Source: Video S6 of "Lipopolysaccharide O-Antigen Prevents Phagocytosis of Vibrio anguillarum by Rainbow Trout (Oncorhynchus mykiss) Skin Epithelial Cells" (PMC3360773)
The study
The authors let epithelial cells migrate off rainbow trout scales onto glass, add the fish pathogen Vibrio anguillarum, and film single motile cells meeting bacteria. They compare wild-type bacteria with mutants to ask which bacterial genes affect these encounters.

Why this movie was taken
It is the complementation control for the wzt deletion mutant. wzt encodes a predicted component of an ABC polysaccharide transporter; here the wild-type gene has been put back into the mutant. Bacteria were added at 10^5 per ml in buffered salt solution, with no mannose pretreatment described. Single panel, greyscale live-cell microscopy, 60x oil objective, poly-L-lysine-coated glass; no fluorescent marker is described. The paper describes these epithelial cells as having a broad lamellipodium at the leading edge and a cell body at the back. Methods state recording for 20 min at 30 frames per second; the time span and playback speed of this clip are not given, and no clock or scale bar is visible. Overlaid text is a title and lab credit.

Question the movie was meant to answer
What happens to bacteria carrying the restored wzt gene when a migrating epithelial cell contacts them?

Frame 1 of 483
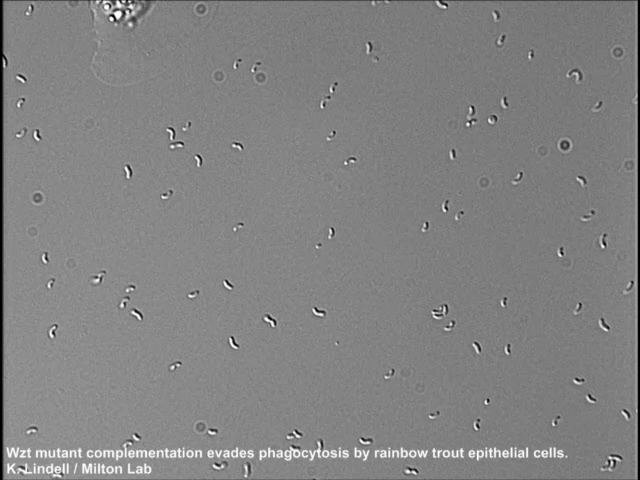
A fish skin epithelial cell, a keratocyte, is about to crawl through a lawn of Vibrio anguillarum. In keratocytes generally, actin polymerising at the front pushes the membrane forward, adhesions grip the glass, and myosin contraction hauls the rear along. That same actin machinery can fold membrane around particles, so these cells can also act as phagocytes. Only part of the cell is in view: its thick, vesicle-packed body sits at the field's edge, and a thin, nearly featureless lamellipodium fans out ahead of it toward the open glass.

The bacteria are short curved rods, mostly single. A few are paired or pinched at mid-cell, as if dividing. Most lie in focus and are probably stuck to the polylysine coating, while the blurred rings are probably bacteria or particles above the glass.

Wzt is predicted to help export a polysaccharide, plausibly the O-antigen of lipopolysaccharide, so restoring the gene should restore that surface coat. The test is whether the cell binds and internalises these bacteria or passes them without uptake. The overlaid title claims evasion, but this frame cannot judge it: no bacterium is clearly engaged by the lamellipodium yet, so this is the state before most encounters.

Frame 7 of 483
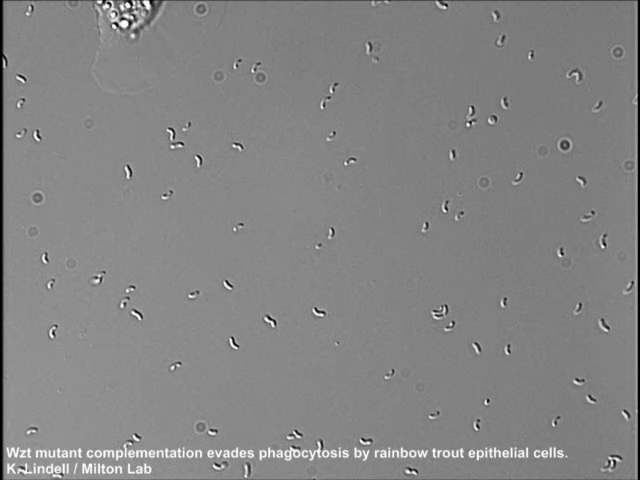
The keratocyte is crawling into the bacterial lawn, its lamellipodium and cell body advancing together. The front edge has moved roughly half a bacterial length onto fresh glass, in small steady steps and without retracting. The vesicle-filled body has come further into view behind it by at least as much, so the cell is moving as a whole rather than just spreading. In keratocytes generally, actin assembly at the front is coupled to adhesion release and myosin-driven contraction behind, which probably explains this matched advance.

The bacteria ahead hold their positions and orientations, which supports the idea that they are stuck to the polylysine coating. Encounters will therefore come mainly from the cell running into them, not from bacteria swimming to it. The front has not yet reached the nearest rods, so there is still no evidence for or against uptake.

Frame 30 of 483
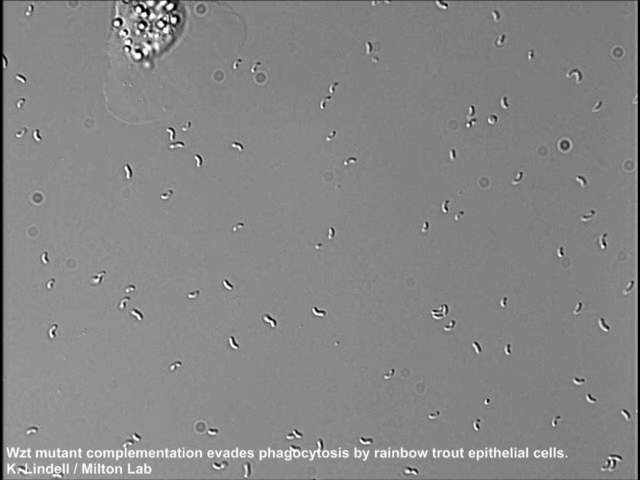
The keratocyte keeps gliding at a nearly constant pace. Its front has gained about two bacterial lengths of glass and the vesicle-packed body has followed by almost the same distance, which strengthens the view of tightly coupled protrusion and body translocation. One flank is drawing inward while a broad sheet on the opposite side comes into view, so the cell is probably moving slightly toward that side, though part of this is simply more of the cell entering the field.

A few tiny specks have appeared within the lamellipodium and stay nearly fixed over the glass as the front moves on. They could be adhesion-related structures or small membrane folds, but their identity is unclear. In fast keratocytes generally, the actin network also stays almost still relative to the substrate while the edge grows past it.

The front is now close to a small cluster of rods, and the side sheet is nearing others. None is visibly displaced or engulfed, so uptake remains untested.

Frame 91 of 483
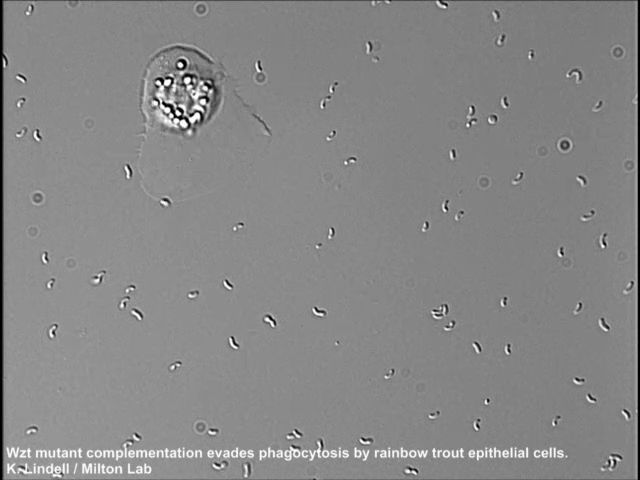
The keratocyte has begun running into bacteria, and contact knocks them loose instead of drawing them in. As the front advances about five bacterial lengths, rods stay put until it arrives, then turn or shift. In the nearby cluster, one rod pivots, is pushed across its neighbour and ends up ahead of it. The two then leave almost together, and motion-blurred bodies appear for a frame each, one about three lengths to the side and one back beside the margin, as expected of bacteria let go into the medium.

A further rod is clearly lifted. It goes out of focus as the sheet reaches it, rides near the margin while changing outline, then appears once over the sheet about three lengths closer to the body and is gone a frame later. That jump is far too fast for transport with the membrane, so the rod was probably moving freely above the cell, though its end is unseen. At least two other rods vanish at the front or side sheet with unseen fates, and another is now displaced at the edge. If restored Wzt rebuilds the polysaccharide coat, it may prevent firm binding.

The rear has entered view. One lateral wing is folding into a ridge, while fine spikes along the opposite flank are probably retraction fibres, consistent with adhesions releasing.

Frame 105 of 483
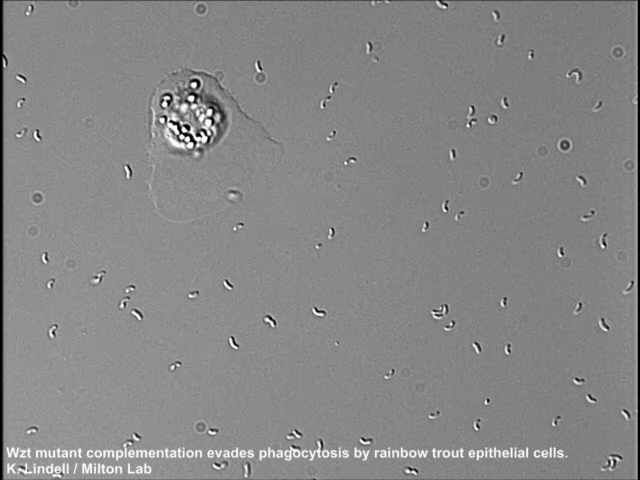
The keratocyte lifts the bacterium at its leading edge off the glass as the margin pushes beneath it. The rod starts in focus at the edge, then blurs within the first few frames as the front passes it. It is therefore probably above the thin lamellipodium rather than inside it. It then shifts sideways by four to five bacterial lengths in uneven steps, its outline changing as if it were tilting, and ends near the front on the opposite side of the sheet, not closer to the cell body.

This is a clearer case of the lifting seen just before. The sideways path suggests a loose tether or drift just above the dorsal membrane; firm binding would more likely carry it rearward. Uptake is not yet excluded, because the rod is still over the cell.

Front, body and rear advance together by a bit more than one bacterial length. The folded wing flattens to a thin edge, probably as tension redistributes, so the contact does not visibly stall migration.

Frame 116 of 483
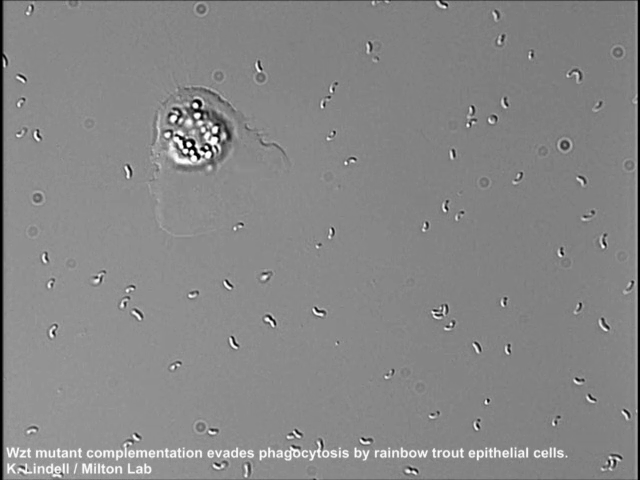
The bacterium lifted by the keratocyte escapes, the clearest evasion so far. Early in the interval the blurred rod leaves the lamellipodium and reappears about four to five bacterial lengths away, over glass ahead of the front. No other rod nearby accounts for it, so it is almost certainly the same one. It then only creeps sideways while changing outline, still out of focus, as if tumbling just above the glass. The fast exit could be its own flagellar swimming or release from a loose tether; the frames cannot separate these. Either way, the membrane neither held nor enclosed it, which settles the uptake left open for this rod and is consistent with a restored surface coat limiting firm binding.

The keratocyte advances about one bacterial length and now meets a single short rod at its margin, still in place. Its lateral wing buckles into a wavy ridge again, and fine fibres trail from the rear, probably as adhesions there are pulled free.

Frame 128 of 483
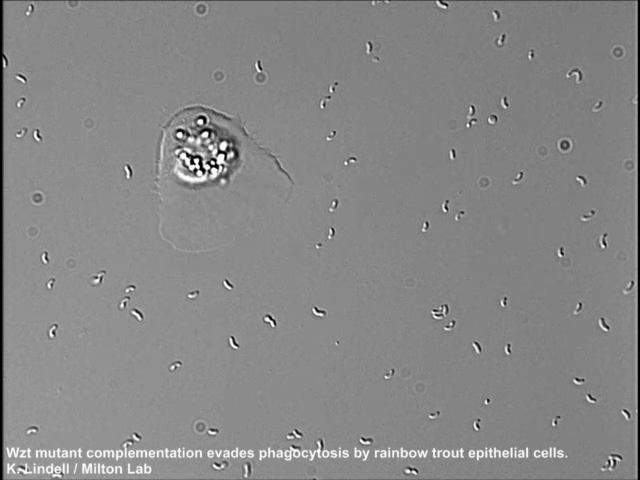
The keratocyte dislodges the rod at its margin, while the bacterium that escaped earlier travels on and resettles. The contacted rod holds for the first few frames. It then leaves abruptly: a motion-blurred streak lies over glass about two bacterial lengths from where it sat, and in the next frame a fainter streak crosses the side of the lamellipodium and is gone. Taken as one bacterium, the change of direction at such speed suggests swimming above the cell rather than capture, although its end is not seen.

The earlier escapee skirts the side sheet out of focus at about one bacterial length per frame, then a sharp rod appears and stays about three bacterial lengths beyond the wing, almost certainly the same one back on the glass. Whether it swam or drifted there is open, because the glass-bound rods and motionless blurred rings around it do not report flow in the medium.

Front, body and rear all advance just over one bacterial length. The wavy wing pulls straight, with short fibres at its base, probably because rear contraction tightens the margin as adhesions release.

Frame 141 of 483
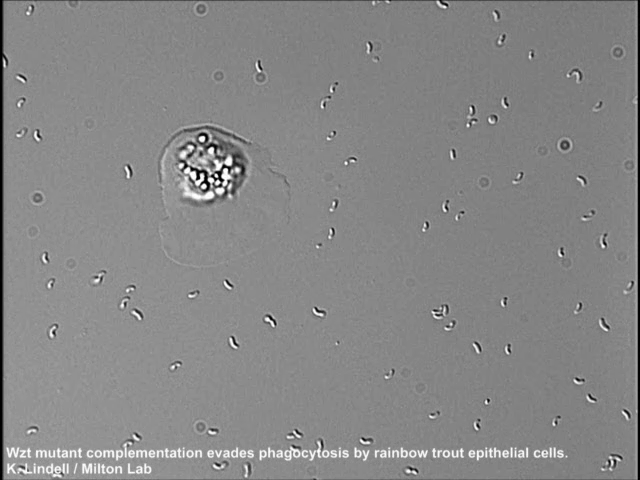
The keratocyte crosses a gap in the bacterial lawn, and its rear remodels as it goes. Front, body and rear each advance by a little over one bacterial length. Midway through, the straight ridge between the body and the lateral wing gives way: its inner part draws in while the wing tip lags, leaving a stepped margin. The rear fibres shorten or vanish, and a tiny speck stays on the glass where a rear corner had been, perhaps a scrap of membrane or adhesion left behind. This fits adhesions releasing unevenly under contraction, with the wing tip still held. A notch also forms on the opposite flank, where the side retracts behind the still-spreading front.

No new bacterium is contacted; the nearest rod ahead is about one length from the edge and has not moved. The escaped rod stays beyond the wing, supporting resettlement. Vesicles shuffle within the body, but none can be traced to a captured bacterium, so they are not evidence of uptake.

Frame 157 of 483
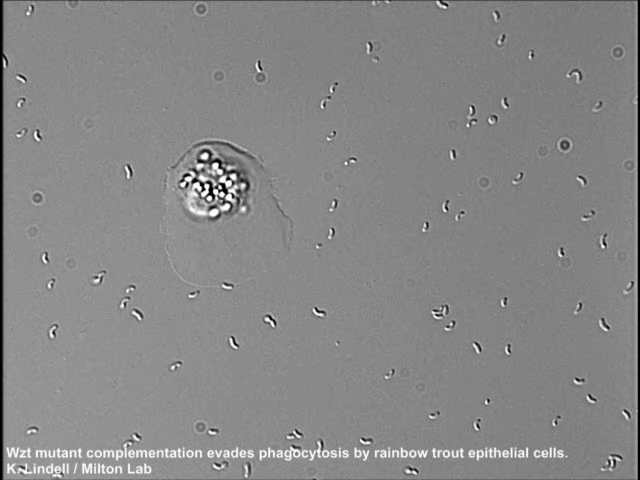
The keratocyte's front reaches its next bacterium and turns it without lifting it yet. The rod keeps its oblique orientation until the margin arrives late in the interval, then swings to lie nearly parallel to the edge, with its centre almost unmoved. It stays sharp, so it is probably still at the glass and pivoting about a remaining attachment as the membrane pushes on it. Turning alone cannot distinguish the start of capture from prying off, but no membrane cup is visible, and earlier rods also shifted at contact before they were lifted. A second rod just ahead of the front has not moved.

The front gains about one and a half bacterial lengths, the body and rear slightly less, so contact does not stall protrusion. The stepped wing margin draws into a more continuous ridge, with short fibres newly visible behind it, and the opposite flank moves inward as its notch smooths. Contraction against adhesions that release unevenly probably explains this narrowing.

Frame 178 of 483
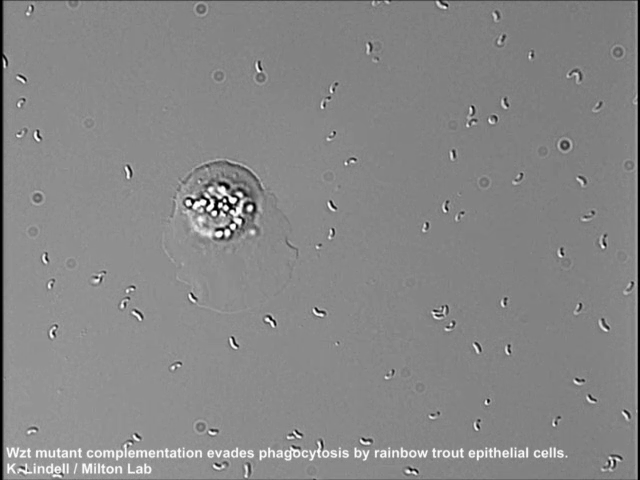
The keratocyte's front knocks one bacterium away and then pushes against a second, which resists. The rod that had pivoted at the margin turns steeply again, then vanishes within the first few frames. At that moment a motion-blurred streak appears over open glass ahead of the front, about six bacterial lengths away. It is very probably the same bacterium darting off, perhaps by swimming, so its turning ended in detachment and not in uptake.

The neighbouring rod stays sharp and nearly in place as the margin reaches it, then swings steeply late in the interval. The central front gains about two bacterial lengths while the edge beside this rod lags, forming a stepped indentation. The rod is probably a small obstacle still anchored to the glass. The indentation might also be an early attempt at wrapping, but no closed cup or inward transport is visible.

Beyond the wing and untouched by the cell, the resettled escapee flips orientation, so it is probably held loosely, and turning alone is weak evidence of membrane force. The body follows the front, while the wing margin becomes wavy and scalloped, probably from uneven adhesion release.

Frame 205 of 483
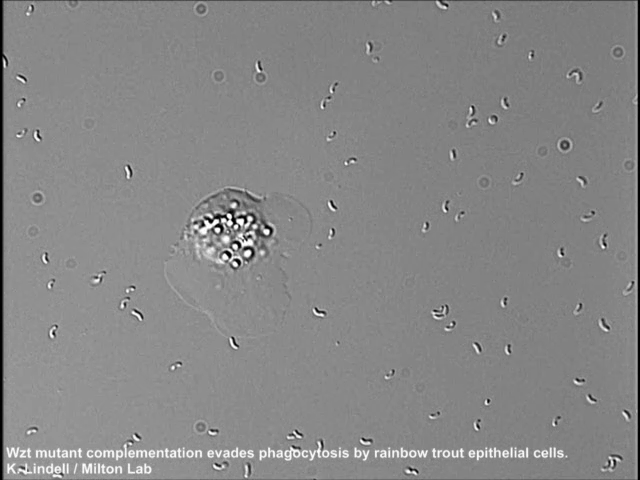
The keratocyte clears two more bacteria from its front, and the obstacle reading gains support. The rod at the indentation stays anchored for most of the interval while the margin bulges beside it. Once the rod vanishes, the indented margin straightens into a smooth slope, suggesting it had been held back locally rather than forming a phagocytic cup. A second rod pivots at contact and disappears in the very same frame. In that frame a blurred body appears over glass beside the front, four to five bacterial lengths from the second rod, and is gone from there a frame later. One of the two, probably the second, therefore escaped; the other's fate is unseen. A tiny speck in the lamellipodium was there before both losses, so it is not evidence of uptake. The front now touches a third rod, still in place.

The folded wing, meanwhile, flattens and spreads beside the body as a thin, rounded lobe, probably because actin-driven protrusion resumes there as contraction eases. The flank ahead of it draws in and becomes scalloped. The body and rear move about two bacterial lengths, slightly more than the front, so these encounters do not stall the cell.

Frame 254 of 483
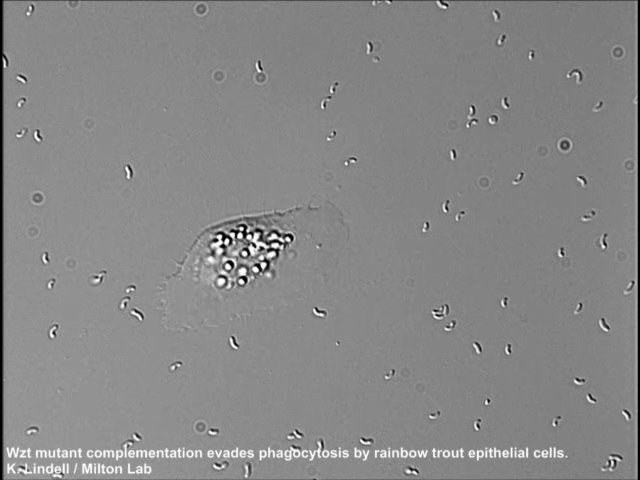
The keratocyte withdraws the centre of its leading edge and spreads sideways. The front stops near the rod it had just reached, turns spiky as probable retraction fibres form, and its centre pulls back by roughly two bacterial lengths. The former wing meanwhile keeps spreading outward, and a smaller lobe widens on the opposite flank, then stalls and becomes ragged. The body shifts toward the wing and elongates, its old rear pulled taut, so actin assembly has probably moved to the flanks, where the lobes compete for direction. Nothing shows that the rod at the front caused the turn.

That rod stays in place and orientation as the membrane retreats, so contact did not capture it or drag it away. The spreading wing reaches two other rods, one of them the escapee that had resettled there. They hold for a while, then leave two frames apart. As the escapee goes, a blurred streak appears just outside the wing about two lengths off; as the second goes, a blurred body appears over glass about four lengths off. Both were therefore probably released outward, the first for a second time. The speck now within the wing lay on the glass beforehand and has not moved, so it is not an internalised bacterium.

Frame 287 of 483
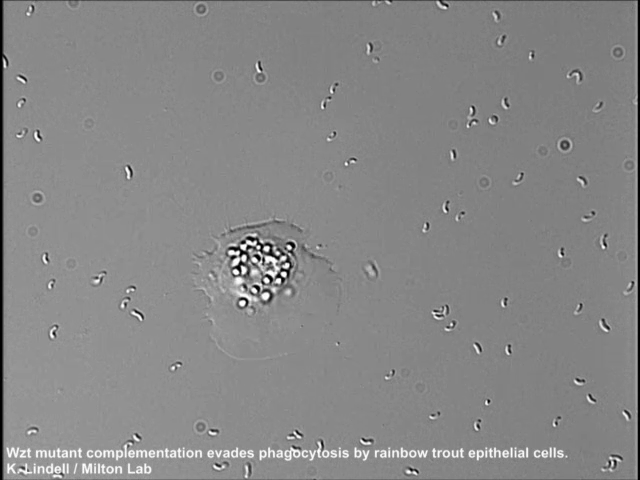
The keratocyte restores a single leading edge on its original front side. The withdrawn centre spreads again into a smooth, convex sheet, gaining about three bacterial lengths. Both flank lobes draw in, leaving spiky margins and probable retraction fibres, and the body becomes rounder. Actin-driven protrusion probably now dominates at this front while contraction gathers the sides.

The renewed front reaches the rod it left behind. That rod turns parallel to the margin, then disappears with no visible transport inward, so its fate remains unseen.

A second rod, beside the wing, gives a clearer escape. It pivots upright at contact, blurs as it lifts, then moves off over about eight frames to lie four to five bacterial lengths away, over glass beyond the flank. Swimming, drift in the medium or release under membrane tension could explain this, but firm capture could not. The speck formerly under the wing stays on the glass as the margin withdraws, supporting its exclusion as an ingested bacterium.

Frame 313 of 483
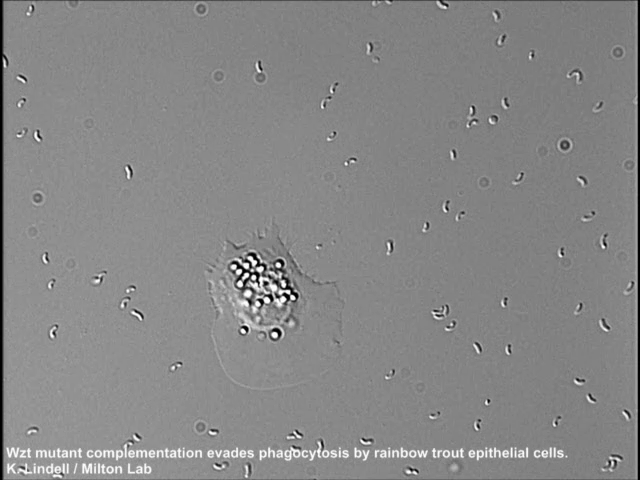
The keratocyte settles back into directed crawling, with its renewed front leading and its body catching up. The smooth leading margin gains about two bacterial lengths in steady steps, and the large vesicles at the front of the body move at least as far, while those at the back lag, so the body stretches along the direction of travel. The rear changes from a fairly smooth ridge to a spiky, concave margin whose tips stay almost still while the membrane between them draws in. Myosin-driven contraction is probably pulling against adhesions that have not yet released.

The bacterium that escaped beside the wing travels about two more lengths, returns to sharp focus early on and then stays put, so it has probably re-attached to the glass. It leaves on much the same heading as the first escapee did, which a slow current in the medium would explain as well as swimming. No other rod is newly contacted. A small round body near the vesicles changes focus, but no captured rod leads to it, so it is not evidence of uptake.

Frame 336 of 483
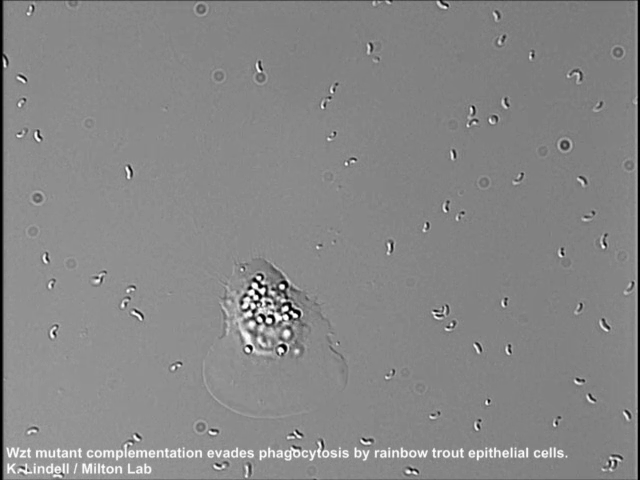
The keratocyte releases its rear and takes on a more polarised shape, a broad rounded fan leading a narrowing tail. The rear tips and the corner of the side margin hold almost still at first. The rear tips then draw in, followed shortly by the corner, leaving a slanted, scalloped edge and fine fibres on one side. Adhesions probably gave way unevenly under the contraction inferred earlier. The rear gains about two bacterial lengths, as does the front, which advances more steadily and widens; the vesicles follow by somewhat less.

No new bacterium is contacted, and the nearest rods beside the fan stay in place, so this stretch adds no test of uptake. A tiny round body appears in the thin rear, but no captured rod leads to it.

Away from the cell, a blurred particle crosses the lawn on a nearly straight path at a little over one bacterial length per frame and leaves the field. It never touched the cell, yet its heading is close to that of the two rods that escaped and resettled. A gentle current carrying loose bacteria is therefore likely, so those slow departures cannot be counted as swimming.

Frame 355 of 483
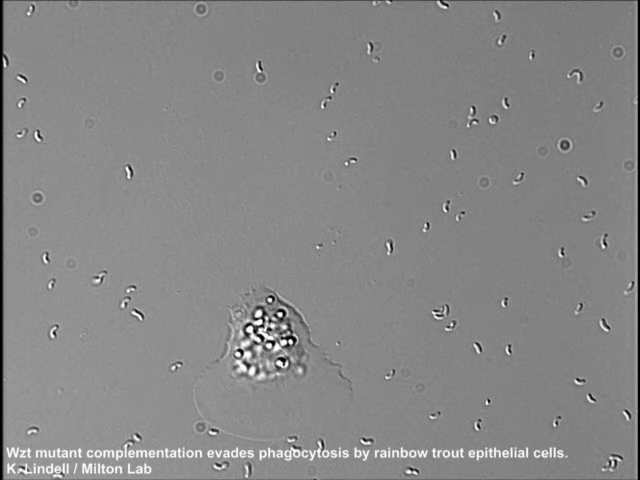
The keratocyte hauls in its rear while its front spreads sideways, becoming slightly shorter and broader and bringing bacteria into contact again. The rear gains about two bacterial lengths and the leading margin about one and a half, while the vesicles follow unevenly and those at the back crowd forward. Contraction is probably pulling the body up against the still-gripping sheet. The flanks between body and fan stay concave and scalloped, as expected where adhesions release piecemeal, and fine fibres trailing from one rear side have largely gone.

The margin arrives at a single rod and at a close pair almost together. The single rod keeps its position and orientation. At the very end the pair changes to one clearly visible rod lying along the edge, so one bacterium has either turned or been lost from view. No cup or inward transport is visible, but contact is too recent to judge uptake.

The tiny round body in the thin rear moves along with the cell, so it is probably in or attached to it, though its origin is unknown.

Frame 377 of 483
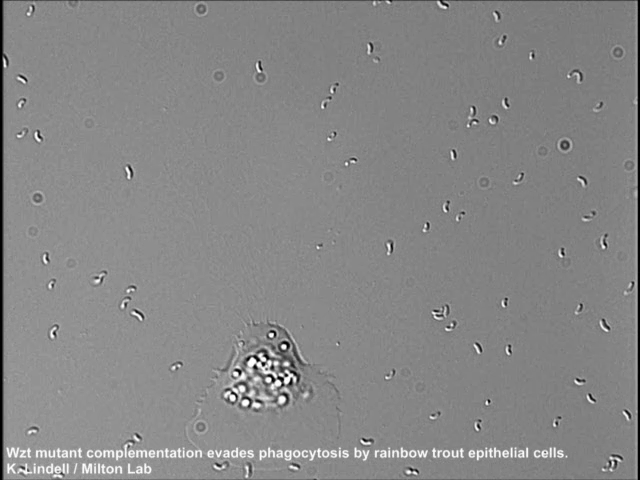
The keratocyte knocks a bacterium off the glass at its front, and the rod leaves in the most complete escape so far. Of the pair just contacted, the rod along the edge vanishes within a few frames as a blurred body appears near the side margin, so the two are very probably the same bacterium. It lingers by the margin, darts a few lengths, then crosses open glass for more than twenty bacterial lengths in all, growing fainter. Its long later leg matches the heading and speed of the loose particle seen before, so a current probably carried it. Nothing held it.

The single rod on the other side leaves too: a streak lies over the nearby sheet as it vanishes, and a blurred body lies ahead of the margin a frame later. A further rod at the front lifts and is probably the body that shoots sideways at about five bacterial lengths per frame, much faster than the drift, so some released rods probably do swim. The pair's other member is not seen again. The blurred ring now over the sheet has not moved; it lies out of focus and is not an ingested bacterium.

The front gains about two bacterial lengths and the rear slightly more, so the body shortens and its vesicles spread sideways. Fresh fibres trail from the rear and one flank draws in, scalloped, probably because contraction is peeling adhesions unevenly.

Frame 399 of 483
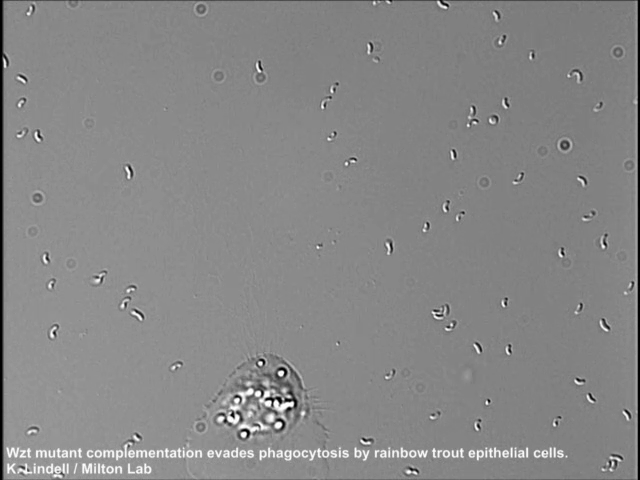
The keratocyte pulls its rear in smoothly and becomes more compact, while its front leaves the field. The rear and large vesicles move about two bacterial lengths. The stepped flanks behind the body first straighten, then the tail rounds into a dome. Probably the last adhesions holding the concave corners gave way, letting myosin contraction and membrane tension even out the margin. Fine fibres stretch from one flank and long, faint ones trail on the glass behind, as expected where membrane peels from the remaining attachments.

Three rods at the front turn as it reaches them and are gone by the end. One of them appears to lift, because a blurred body lies beside its site just after it is lost. None can be followed inward, but the front is leaving view, so most of this is unseen. Over the last several frames a blurred body comes away from the same side of the front and moves off across open glass on the heading of the earlier drifting bodies. It may be one of these rods, but the link is not continuous. The out-of-focus ring stays put as the flank margin draws in toward it, supporting its exclusion as an ingested bacterium.

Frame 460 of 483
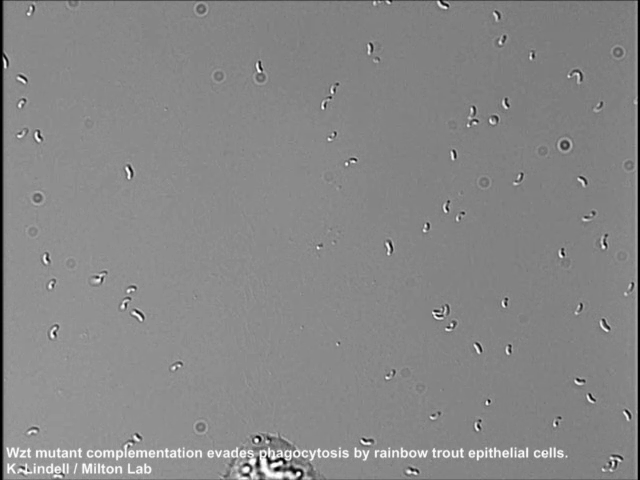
The keratocyte crawls out of view at a fairly steady pace, its rear gaining about five bacterial lengths. The domed tail briefly becomes blunt, with small corners, then rounds again as the fibres on one flank dwindle. The last adhesions there probably held for a moment before contraction pulled them free. Fine fibres still radiate from the rear, and vesicles reshuffle within the body, but none can be traced to a captured rod.

The out-of-focus ring now lies over bare glass in the same place, which confirms it was never inside the cell. Behind the cell lies a lane largely empty of rods, with scattered specks and faint lines that are probably adhesion or membrane remnants, while rods outside it hold their places.

Across the movie, several contacted bacteria were followed escaping and none was followed inward. This supports evasion with wzt restored, although many rods' fates went unseen and attributing it to Wzt needs comparison with the mutant.

